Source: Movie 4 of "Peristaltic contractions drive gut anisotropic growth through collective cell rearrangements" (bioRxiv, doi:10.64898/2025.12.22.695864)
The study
The authors use the caecum, one of a pair of fairly straight gut tubes that protrude from the main tract of the chicken embryo. They culture it outside the embryo, change its contractions with drugs or light, and test what contractions and cell proliferation do in its growth.

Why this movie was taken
It is part of the basic description of the culture system, and pairs with a movie of a whole caecum at embryonic day 10 (E10). Here a whole caecum, cut off at its junction with the main tract at E10, is seen after 3 days of culture (label "E10+3"). No drug or light stimulation is mentioned. It lies in a canal of PDMS (silicone; internal dimensions 0.8 x 1 mm) that prevents drift, seen from above with a stereomicroscope. The image is greyscale with no fluorescent marker. Single panel; images were acquired every 1 s; the printed clock runs from 00min00sec to 09min57sec. No scale bar; the proximal and distal ends are not labelled.

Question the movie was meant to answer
What movements, if any, does the caecum make after three days in culture, and where, in which direction and how often?

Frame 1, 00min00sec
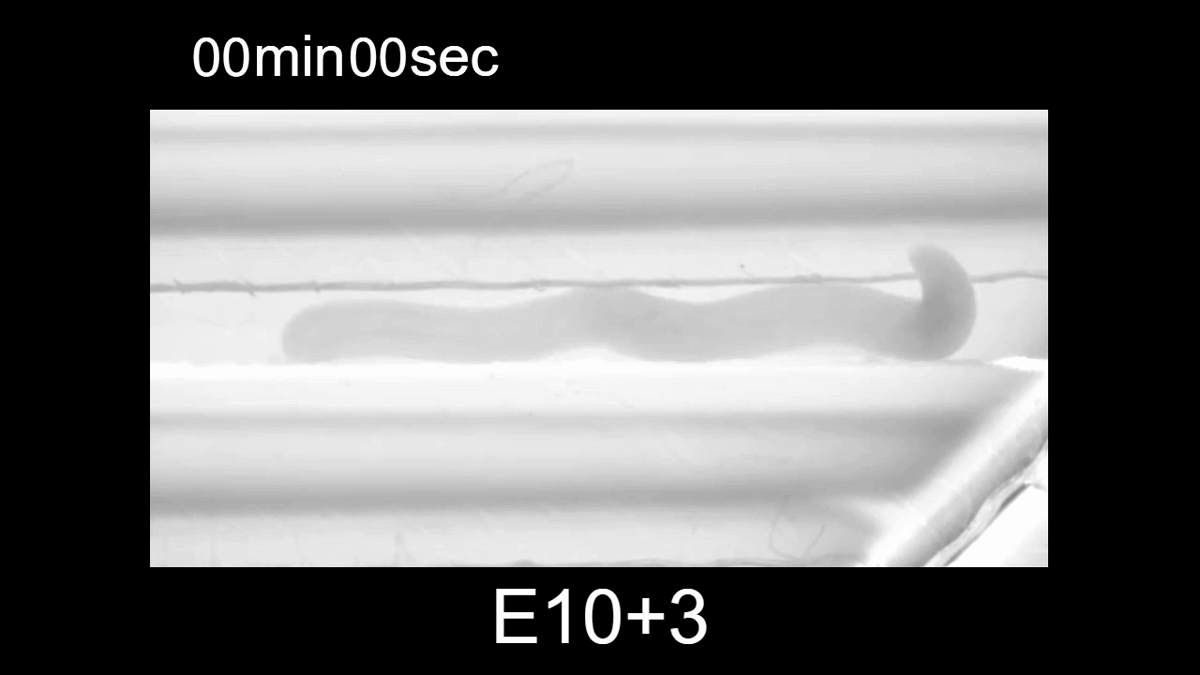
The caecum is a blind-ended side tube of the gut: an epithelium around a lumen, wrapped in mesenchyme in which circular smooth muscle has differentiated by about this age, along with enteric neurons. In other studies of embryonic chick gut, early contractions are myogenic: calcium waves pass between coupled muscle cells, and each wave squeezes a ring of wall that travels along the tube. Interstitial cells of Cajal and nerves take on pacing and coordination later. A wave narrows the lumen and pushes fluid, and it also loads the wall mechanically, which is why contraction could matter for growth. With no drug or light applied, this recording tests whether a caecum cut from the main tract and cultured for three days still generates its own rhythm, and where waves start, which way they run and how often.

At time zero the organ is intact and smooth-edged, with no obvious wall breakdown. Its girth is fairly even, with no sharp constriction ring, so it may be between waves, though a single frame cannot show that. The shaft undulates gently and one end curls into a tapered hook; growth in a confined canal or uneven muscle tone could each explain this. I cannot yet say which end is proximal.

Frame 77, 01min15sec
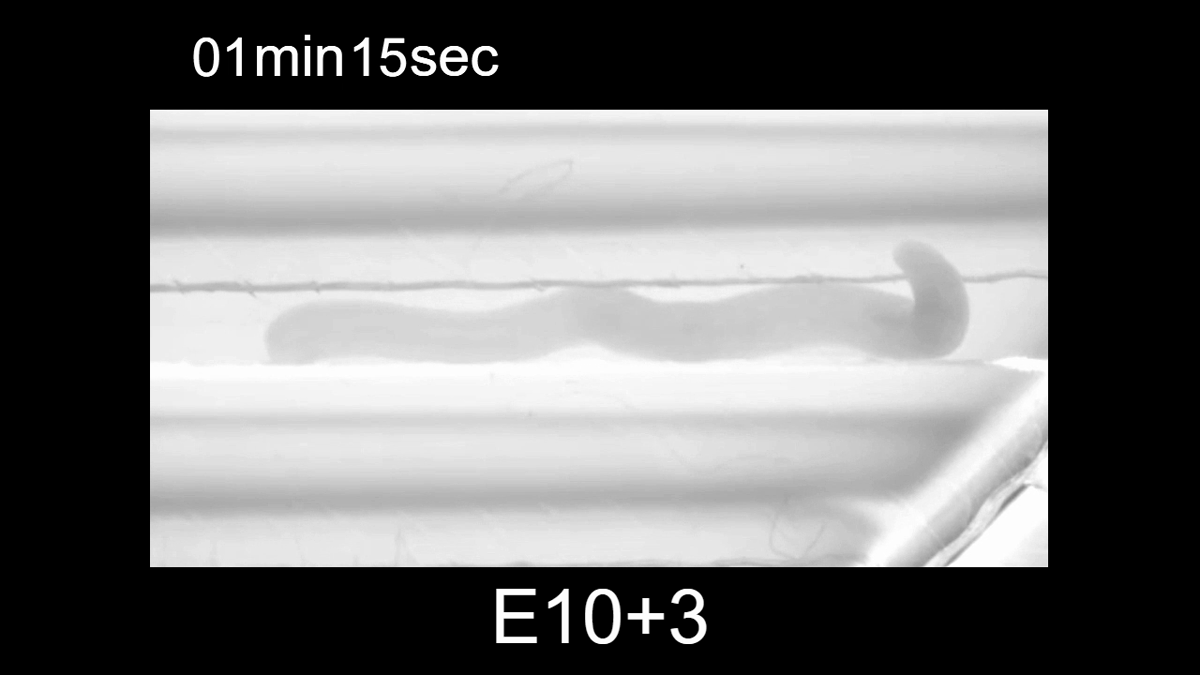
The cultured caecum is still contractile: without drug or light, a contraction wave starts in its straight half at about 58 seconds. The free end, motionless until then, pushes out by nearly half a tube width within four seconds, then gives back over a third of that by 1 min 15 sec. Behind it a slim, paler ring of wall runs inward at roughly a third of a tube width per second and reaches the middle of the organ at about 1 min 14 sec. Circular muscle is probably being recruited segment by segment, and the squeezed wall and luminal fluid lengthen the tube. Growth would be too slow to do this.

The hooked end acts separately and more slowly. Its arm narrows from about 30 seconds, and the narrowing creeps down to the bend by about 45 seconds. Dark material inside the bend then shifts toward the shaft and lies at the inner curve by 1 min 15 sec. A local contraction pushing luminal content is likely, though bunched mucosa could look similar. The bend jerks inward only as the ring from the straight half reaches the middle, so a pull from the shaft probably explains that movement.

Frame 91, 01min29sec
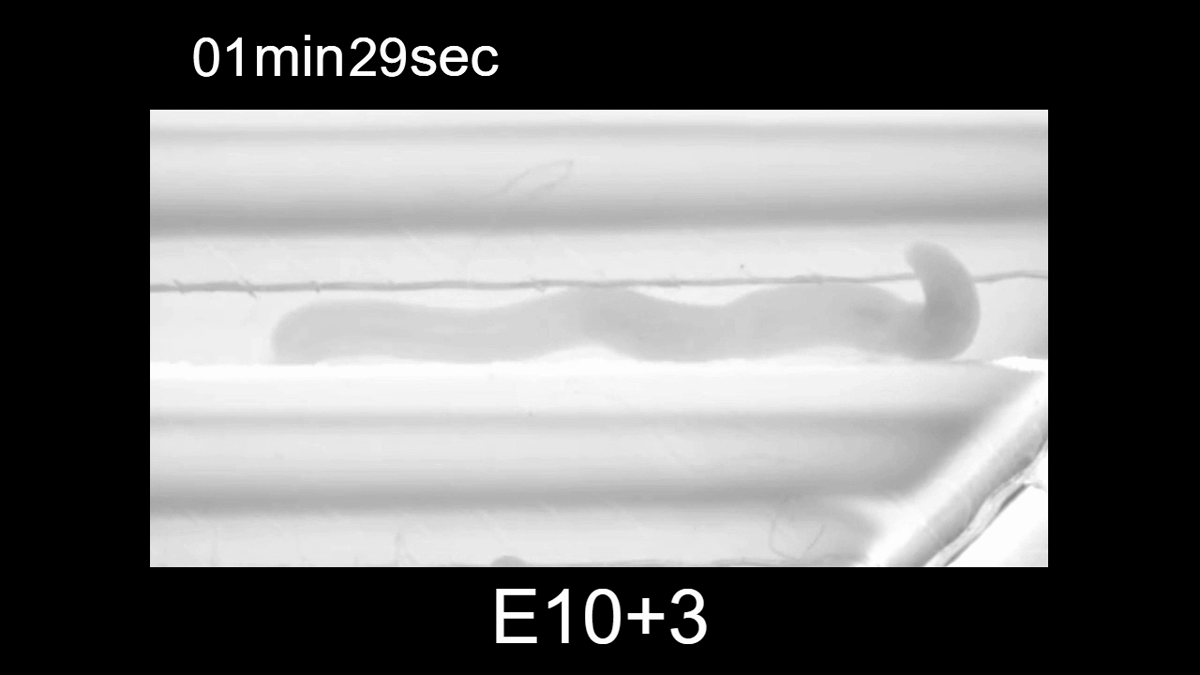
The wave from the straight half has crossed the middle of the caecum and now runs toward the hook. A dip in the wall sharpens into a notch by 1 min 19 sec, then advances well over half a tube width by 1 min 29 sec, and it continues the track of the slim ring from the straight half. A fixed bend would not migrate like this. The ring slows from about a third of a tube width per second to under a tenth once past the middle, so the circular muscle there probably conducts or recovers more slowly.

The straight half slowly shortens as its muscle relaxes. The hooked half lengthens, pushing the bend outward, most clearly after 1 min 23 sec. The dark material at the inner curve meanwhile separates from the bend and moves toward the middle while the shaft beside the bend narrows behind it. The hook's own contraction has therefore probably entered the shaft, and two contractions are now approaching each other.

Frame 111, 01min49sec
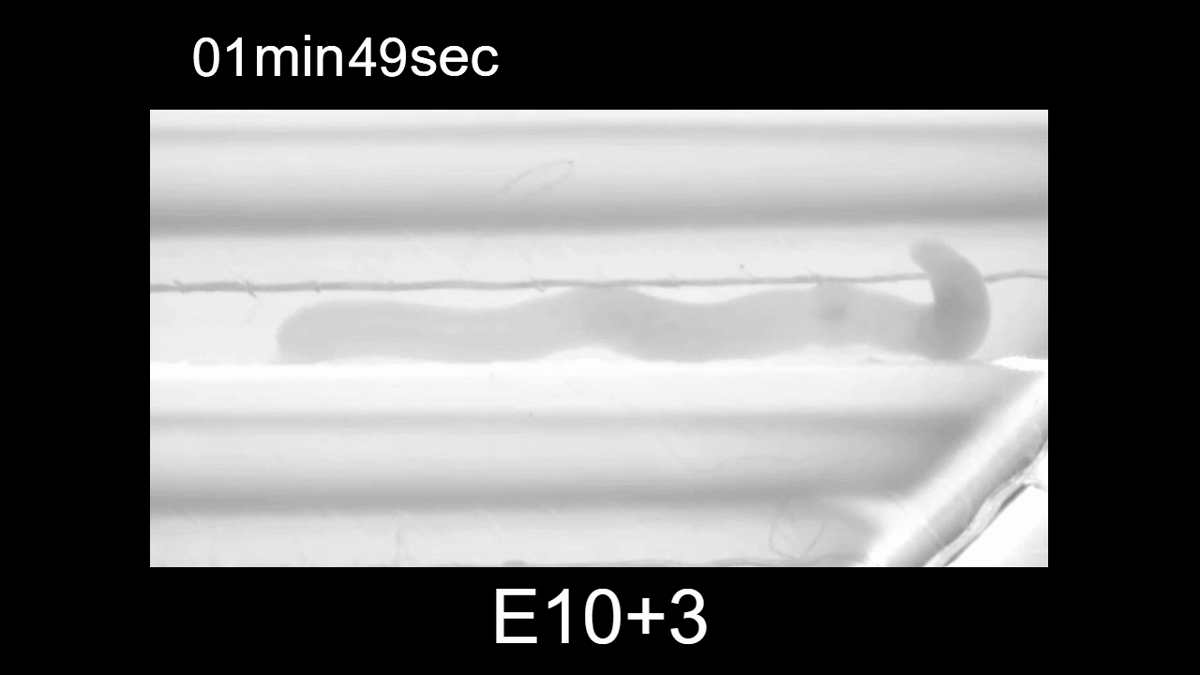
Two contractions close on each other in the hooked half of the caecum. The dark patch from the bend moves toward the middle, covering a little over half a tube width in 20 seconds, and becomes more compact. The wave from the straight half comes the other way, its slim ring advancing somewhat over one tube width toward the patch. By 1 min 49 sec the wall is narrowed on both sides of the patch and bulges around it. That makes the patch more likely to be luminal content trapped between two squeezes than a contraction ring itself, although folded mucosa could contribute.

Between patch and hook the shaft slims and lengthens, and the bend shifts further outward, mostly after 1 min 35 sec, as expected if circular muscle stays contracted behind the advancing front. The straight half shortens only slightly, still relaxing.

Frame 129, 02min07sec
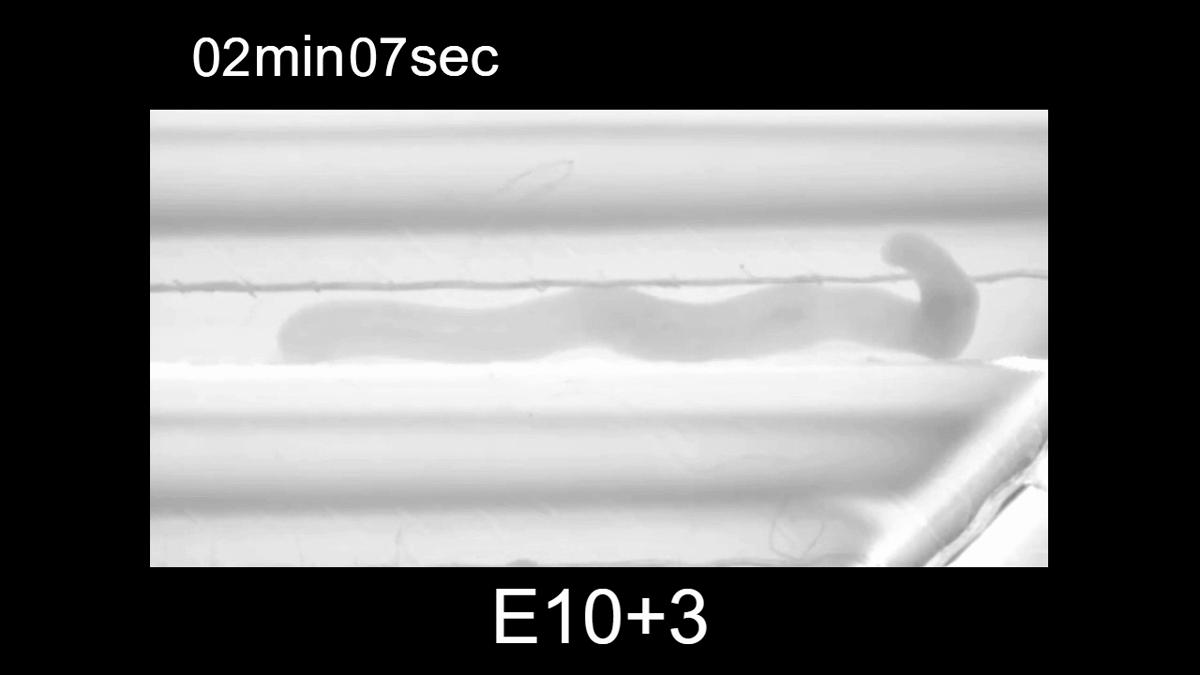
The two contractions meet in the hooked half at about 1 min 52 sec and neither continues past the other. The trapped dark patch loses its compact shape within about two seconds and spreads to both sides, as content would when the wall around it relaxes. In other embryonic chick gut, opposing waves annihilate on meeting [PMC5319669], because each runs into muscle that has just contracted.

At about 2 min 00 sec a new slim ring appears in the shaft beside the bend and moves toward the middle. The spread material gathers ahead of it and is compact again by 2 min 07 sec. This is therefore probably a new contraction started near the bend, pushing the same content, and not the earlier one recovering.

The bend stays extended until about 1 min 57 sec, then draws back, fastest in the last seconds. The hook's free arm reaches farther toward the shaft and looks longer; contraction within it is my guess, although bending could contribute. The straight half barely changes.

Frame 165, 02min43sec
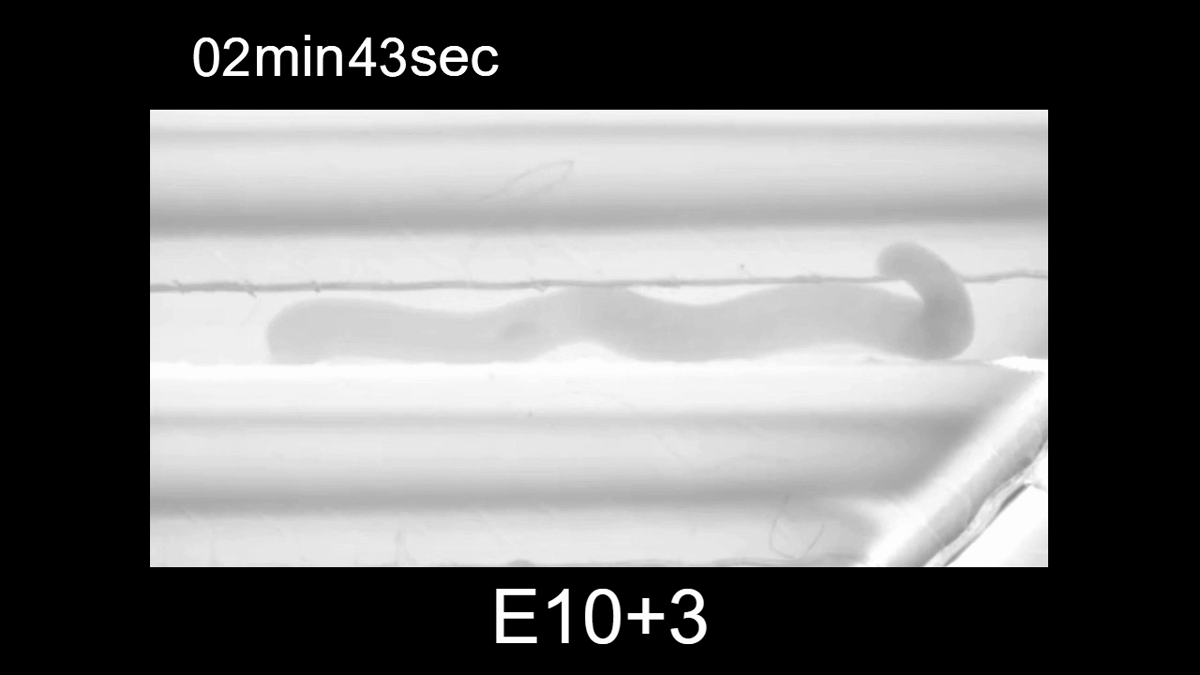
The contraction that started beside the bend runs from the hooked half through the middle and into the straight half. Its dark patch can be followed throughout, covering roughly four tube widths in 36 seconds. It crosses the middle near 2 min 37 sec and then speeds up about fourfold, to roughly a third of a tube width per second. Coupled circular muscle probably carries excitation across the whole shaft, faster in the straight half in both directions.

A slim, paler ring follows the patch through the hooked half at a distance of about one tube width, and a wall dent moves with it from about 2 min 25 sec. The ring is the squeeze itself, and the dark patch ahead of it is probably luminal content being pushed along. As the wave enters the straight half, the free end there begins to extend, probably because wall and fluid are displaced lengthwise.

The bend draws slightly inward while the wave crosses the middle, as it did near 1 min 15 sec. The hook's arm thickens early, as if relaxing, and later sinks toward the shaft.

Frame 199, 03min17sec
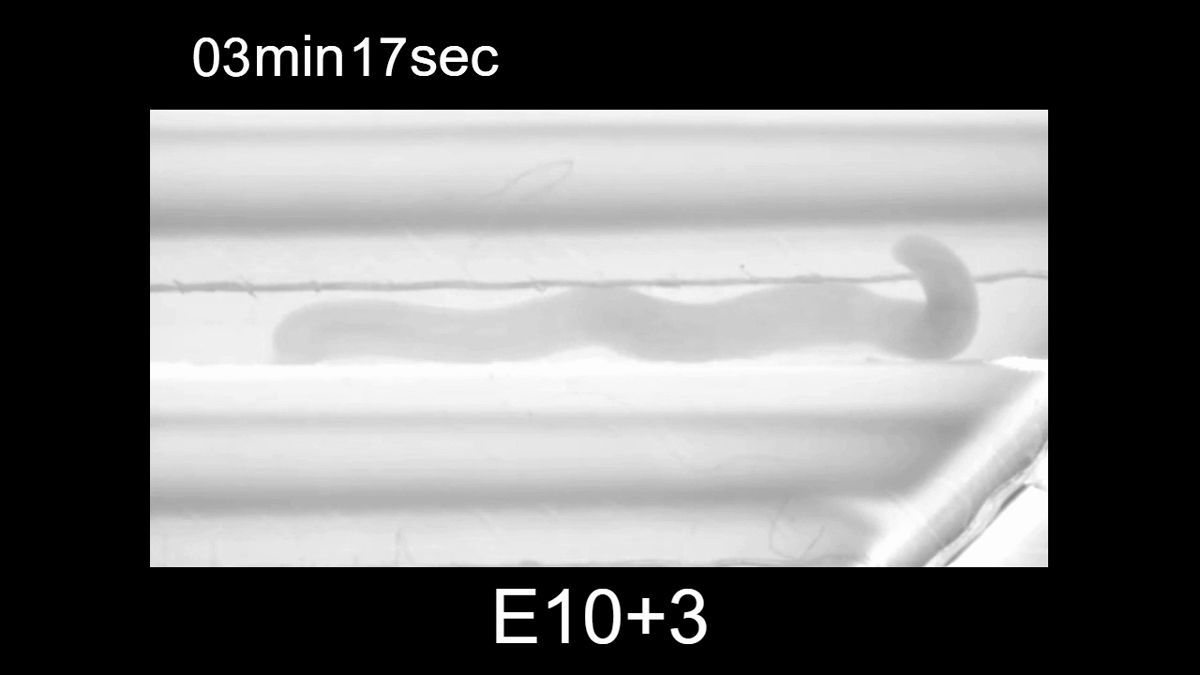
The contraction that crossed the middle runs through the straight half to the neighbourhood of its free end. The dark patch covers a little over two tube widths in six seconds, and the slim ring follows it to within about a tube width of the tip by 2 min 52 sec, when the free end is extended by over half a tube width. Once the wall relaxes, the patch does not vanish: it spreads into a faint lengthwise streak behind the tip and stays there. A contraction ring would not persist like that, so this is probably luminal content swept to the closed or collapsed end. The free end then recoils, quickly at first.

The hooked end becomes active next. Between 2 min 59 sec and 3 min 07 sec the arm lifts away from the shaft while the bend moves outward. By 3 min 11 sec the shaft beside the bend also narrows, and this slim ring starts to move toward the middle. A new circular contraction entering the shaft from the hook is likely, making the hook a recurrent starting site.

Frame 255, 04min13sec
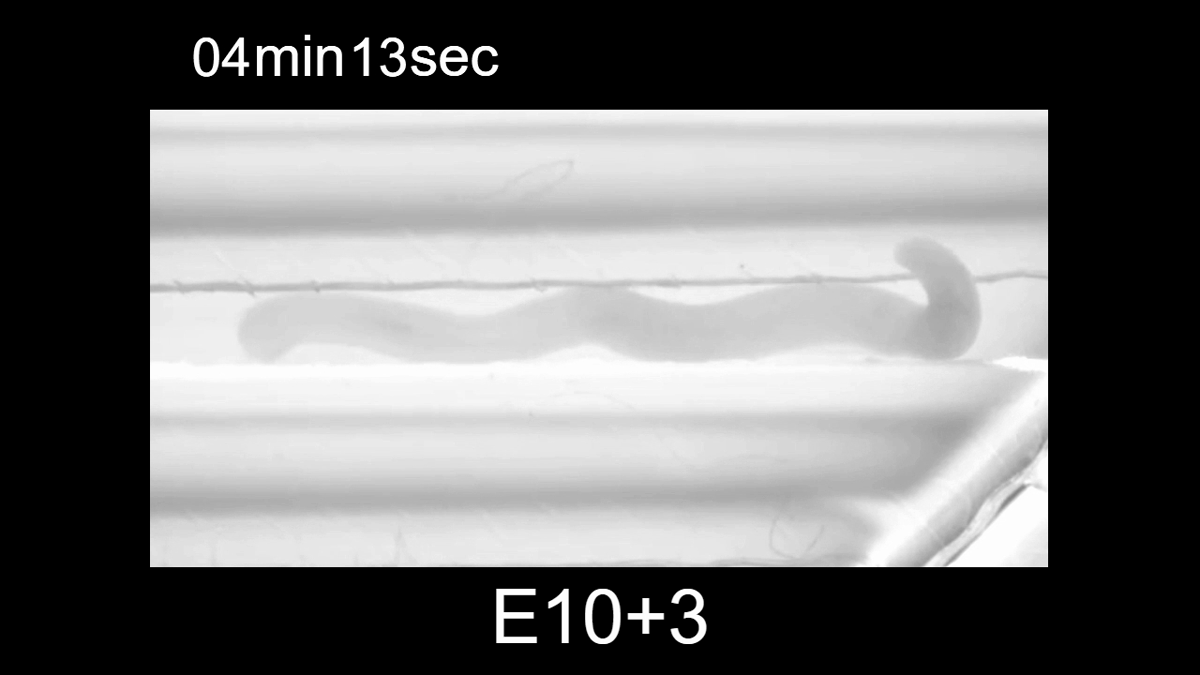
The caecum sends a second wave along the same route, from the hooked half through the middle into the straight half. Its slim ring can be followed throughout: it moves about two tube widths through the hooked half between roughly 3 min 34 sec and 3 min 58 sec, crosses the middle at about 4 min 06 sec and then accelerates. The hook moves outward until about 3 min 35 sec and recoils as the shaft behind the ring relaxes. The straight free end holds nearly still until 4 min 07 sec, then extends by over half a tube width within six seconds. It does so only after the ring has entered that half, which fits one travelling wave and not simultaneous contraction.

The two waves from the hook side crossed the middle about 1.5 minutes apart. The extension near 1 min 03 sec was different, being the start of an inward wave. From about 3 min 33 sec the hook's arm narrows again and the narrowing creeps to the bend by about 3 min 47 sec, much as before 0 min 45 sec. A further contraction has probably started in the arm. Whether muscle or interstitial cells set this rhythm is not visible.

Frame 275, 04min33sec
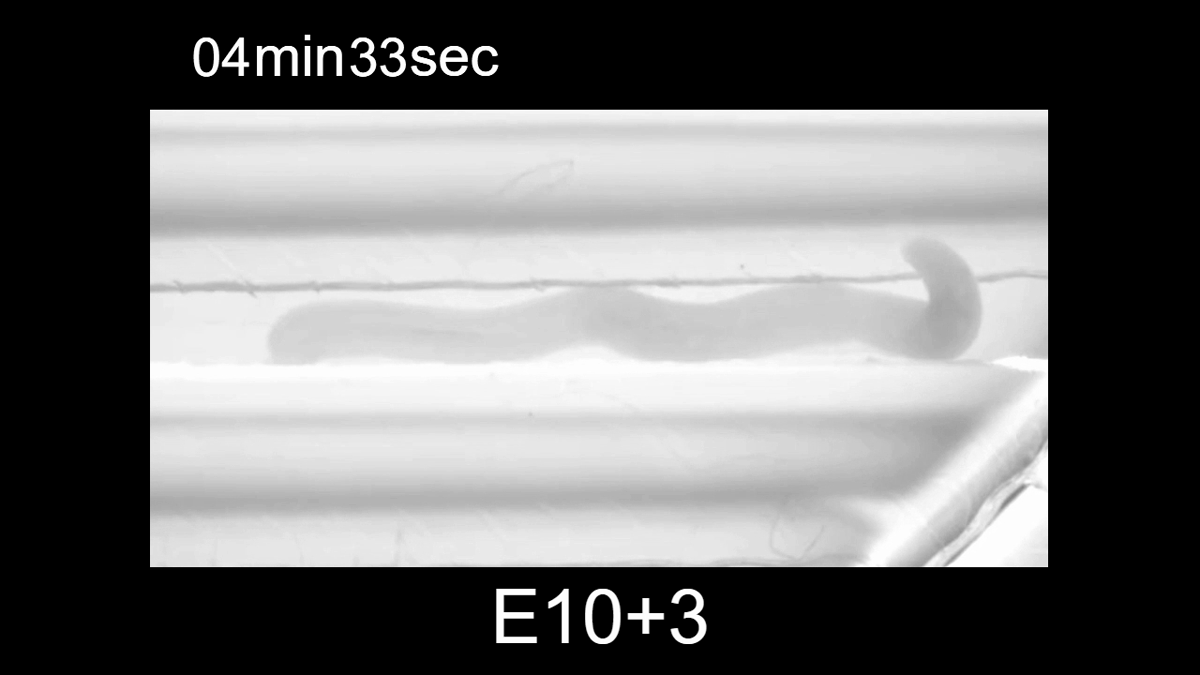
The straight half of the caecum finishes the wave that came from the hook side and relaxes. Its free end extends slightly more until 4 min 16 sec, then recoils by roughly 0.4 of a tube width within four seconds while the segment behind it thickens. Circular muscle is probably releasing its squeeze, letting the stretched wall spring back and the lumen refill.

The dark material that had been lying behind the tip is swept about one tube width toward the middle and compressed into a small patch by 4 min 15 sec, against the direction of the arriving ring. It then spreads again into a lengthwise streak and stays put. The segment near the tip is slim at the same moment, so a short inward contraction from the free end probably met the outward wave; content squirting back through an incompletely closed ring is the alternative.

At the other end, a slim ring beside the bend enters the shaft and advances about one tube width, although the hook itself barely moves. The contraction that began in the arm is therefore probably travelling on.

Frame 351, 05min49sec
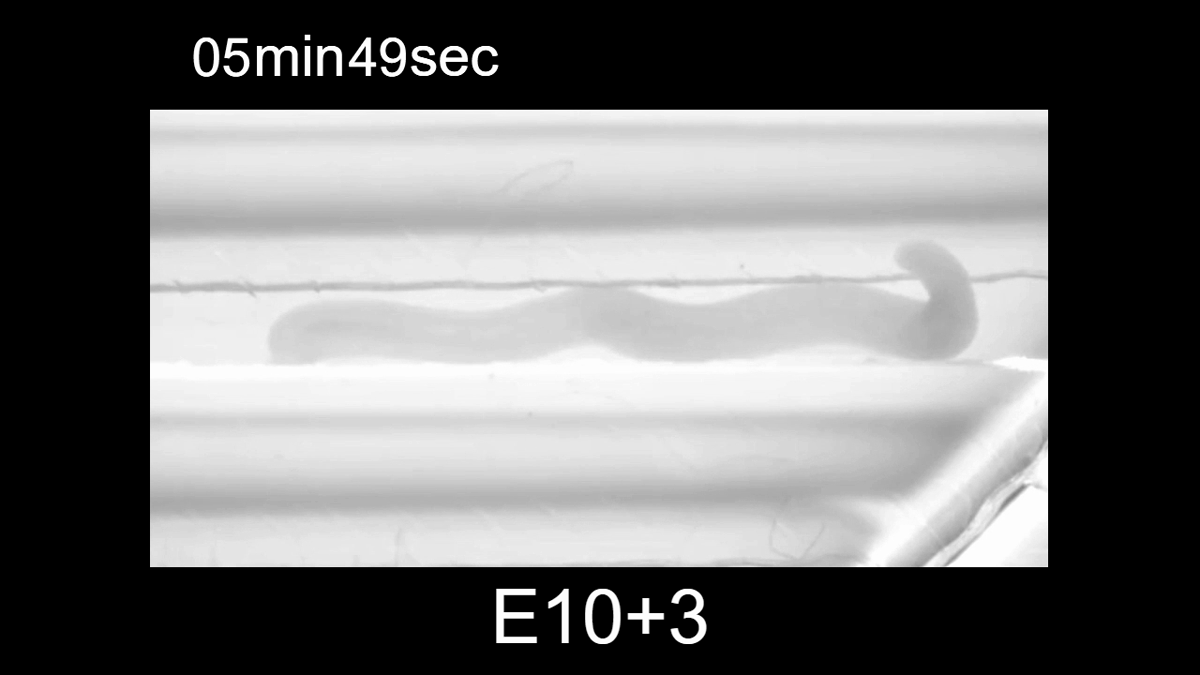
The caecum carries a third wave from its hooked half to the free end of the straight half. Its slim ring and the dent beside it cover about two tube widths between 4 min 47 sec and 5 min 11 sec, cross the middle at about 5 min 15 sec and then run through the straight half in roughly 15 seconds. The bend dips inward briefly as the ring crosses. The free end extends in two steps, by about a quarter of a tube width at 5 min 21 sec and by nearly two-thirds at 5 min 29 sec, when the ring reaches it, then recoils by 5 min 49 sec. Circular muscle is probably squeezing and releasing segment by segment.

The streak of dark material left in the straight half moves only when the ring reaches it, is carried to the tip and is left there. This again suggests content pushed by the squeeze. The three outward waves crossed the middle near 2:38, 4:06 and 5:15, at intervals of roughly 70-90 seconds, a rhythm that needs no main tract.

From about 5 min 33 sec the hook's arm slims and the narrowing moves toward the bend, so another slow contraction has probably begun there.

